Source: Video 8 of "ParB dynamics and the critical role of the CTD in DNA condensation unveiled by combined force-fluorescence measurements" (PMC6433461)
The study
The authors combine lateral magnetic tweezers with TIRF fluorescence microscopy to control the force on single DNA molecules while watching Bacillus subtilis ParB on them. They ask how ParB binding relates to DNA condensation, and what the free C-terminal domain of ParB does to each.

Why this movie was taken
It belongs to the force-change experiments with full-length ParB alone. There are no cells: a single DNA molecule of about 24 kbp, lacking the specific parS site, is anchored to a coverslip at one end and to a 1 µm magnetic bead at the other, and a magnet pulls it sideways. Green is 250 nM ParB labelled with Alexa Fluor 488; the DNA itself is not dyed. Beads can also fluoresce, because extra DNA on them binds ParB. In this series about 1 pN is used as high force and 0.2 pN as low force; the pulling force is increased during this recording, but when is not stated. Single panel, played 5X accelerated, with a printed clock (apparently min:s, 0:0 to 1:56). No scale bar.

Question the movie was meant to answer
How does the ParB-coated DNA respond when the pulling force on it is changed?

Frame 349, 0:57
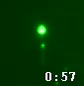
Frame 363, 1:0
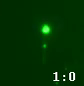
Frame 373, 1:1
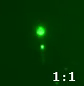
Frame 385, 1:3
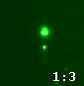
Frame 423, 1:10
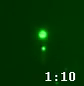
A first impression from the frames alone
At the same total length, before and after the force rise, the DNA is shared out differently: the anchor side stays shorter although the pull is stronger. Seen: the bead is almost equally far from the anchor at 0:57 and 1:40, so the two moments can be compared without correcting for total extension. By contact-sheet estimate, the particle-to-bead stretch is roughly a tenth longer at 1:40, and the anchor-to-particle stretch is roughly a tenth shorter. The narrower bead swing at 1:40 suggests higher tension. Established: two stretches of one flexible molecule under the same tension should lengthen in the same proportion. Inference: the bead side largely recovered, while the anchor side had DNA locked away or the particle slipped toward the anchor. A uniform set of reversible bridges, or tension alone, would not do this. The particle may be a local site of force-resistant compaction, or a mobile clamp.

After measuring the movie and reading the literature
DNA beside a bound protein particle shortens unevenly
On one DNA molecule carrying a bright protein particle, the stretch between the particle and the glass became shorter relative to the other stretch within a few seconds, when the DNA was near its shortest, and stayed so after the pull was raised; the cause is not settled.

A bright particle, presumably ParB, docks on this DNA early in the movie and divides it into an anchor side and a bead side. The first reader compared two moments of equal total length and saw the anchor side shorter in the later one. Tracking confirms this in the one molecule available. At 34.5 px total, the anchor side is 18.7 px before and 17.6 px after, and the bead side 16.1 and 17.4 px. All 69 of 69 tracked frames after frame 511 (to 649) lie beyond 3 sd below the earlier curve, against 1 of 159 before. Stage drift and the choice of anchor row do not remove it. Lateral bead motion shows that the later pull is stronger.

The timing differs from the reader's account. The two sides shorten roughly, not exactly, in proportion for about 55 s; the slope drifts from 1.71 to 1.29. One large change then stands out, -0.80 px centred near frame 495, against at most 0.33 px at other times. It begins when the DNA is near its shortest and before the bead rises steadily near frame 507. When the bead does rise, both sides lengthen. The pull exposed an asymmetry largely made at low force.

The cause is untested. The DNA is undyed, so loss of free DNA on one side and slipping of the particle give the same lengths. A changed bead attachment offset also fits the steady data equally well (0.396 versus 0.395), though it needs an offset larger than the bead radius. What favours extra compaction on the anchor side, about 50%, is a faint second band midway to the anchor: contrast about 1.7 afterwards, at most 1.26 at the same particle position before, and 0.69-1.23 in Videos 2 and 7. Against it, the band becomes distinct only after frames 505-521, later than the start of the switch. Uneven brightness also occurs on stretched DNA in Fig. 2D, and the band's motion is near the resolution limit. Lasting surface pinning some way from the anchor is disfavoured by the particle's swing, but brief contact is not excluded.

The paper reports that this molecule does not recover and suspects the surface; Figs 2 and 5 do not show it. PMC11317135 already shows ParB multimers compacting slack DNA in a way that 60 pN does not fully undo. What remains new is only when, and on which side of a particle, the loss appeared, once. None of the 5 other movies opened can test it.

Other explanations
1. Particle slipped about 4% of the DNA (about 1 kbp, inferred) toward the anchor: about 20%. For: fits the lengths; it moved on the DNA just after docking. Against: roughly steady for about 55 s; does not explain the band.

2. Surface contact of anchor-side DNA: about 14%. Against lasting pinning: particle-to-bead lateral slope 0.545 [0.482-0.606]; a free anchor predicts 0.50, pinning at row 58 about 0.39. The row-by-row swing is weaker evidence: slopes after the rise exceed geometry everywhere (row 62: 0.21 versus 0.07), so that measure is biased. Brief contact, or attachment within a few pixels of the anchor, is not excluded. The authors suspect the surface.

3. Bead rotation or attachment offset: about 12%. A common stretch ratio with offsets 1.6 then 4.2 px fits as well as redistribution with one offset (cost 0.396 versus 0.395). On re-extension alone redistribution is favoured (0.339 versus 0.427). An offset of 4.2 px exceeds the 2.9 px bead radius (inferred scale), and rotation does not explain the band or, if the magnet returned to the same place, the high-force comparison.

4. Anchor error, drift, saturation or codec: about 4%.

5. Tension alone: excluded as sole cause by the shift at matched length.

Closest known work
PMC11317135 (opened), nearest: B. subtilis ParB multimers on DNA; DNA relaxed 5 s, then stretched; compaction and loops not fully undone even at 60 pN. Same: particle on DNA, slack, force-resistant shortening. Differs: optical tweezers, protein-free channel; in the section read, no comparison of DNA length on the two sides of one multimer. Left as new: only when and on which side of a particle the loss appears, in 1 molecule.

Opened in part: PMC4333373, ParB condensation reversed by 4 pN in many small steps, end-to-end only. PMC8299390, extension not recovered by force on parS DNA with CTP. PMC10681803, ParB clusters tracked along DNA and DNA share computed. PMC5731820, force-decondensed tethers re-condense. PMC4725763, SMC clusters; ParB compaction end-biased under flow. PMC5831119, lateral tweezers; off-centre attachment corrections.

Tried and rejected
Longitudinal fluctuation partition (particle y on bead y): 0.49-0.62 for most of condensation (but 0.80-0.89 in 445-487) and 0.34-0.44 after; noise-attenuated, not relied on.

Total anchor-side fluorescence to separate slip from lock-up: 180 before, then 147, 143, 159; confounded, inconclusive.

Offset-change versus redistribution model: no preference on the steady data, mild preference for redistribution on re-extension.

Earlier statement that the particle lost no brightness: withdrawn as too strong. Earlier use of row-wise swing as proof that the band is off the glass: downgraded. Claim of near-perfect proportionality before the switch: narrowed to 'roughly'.

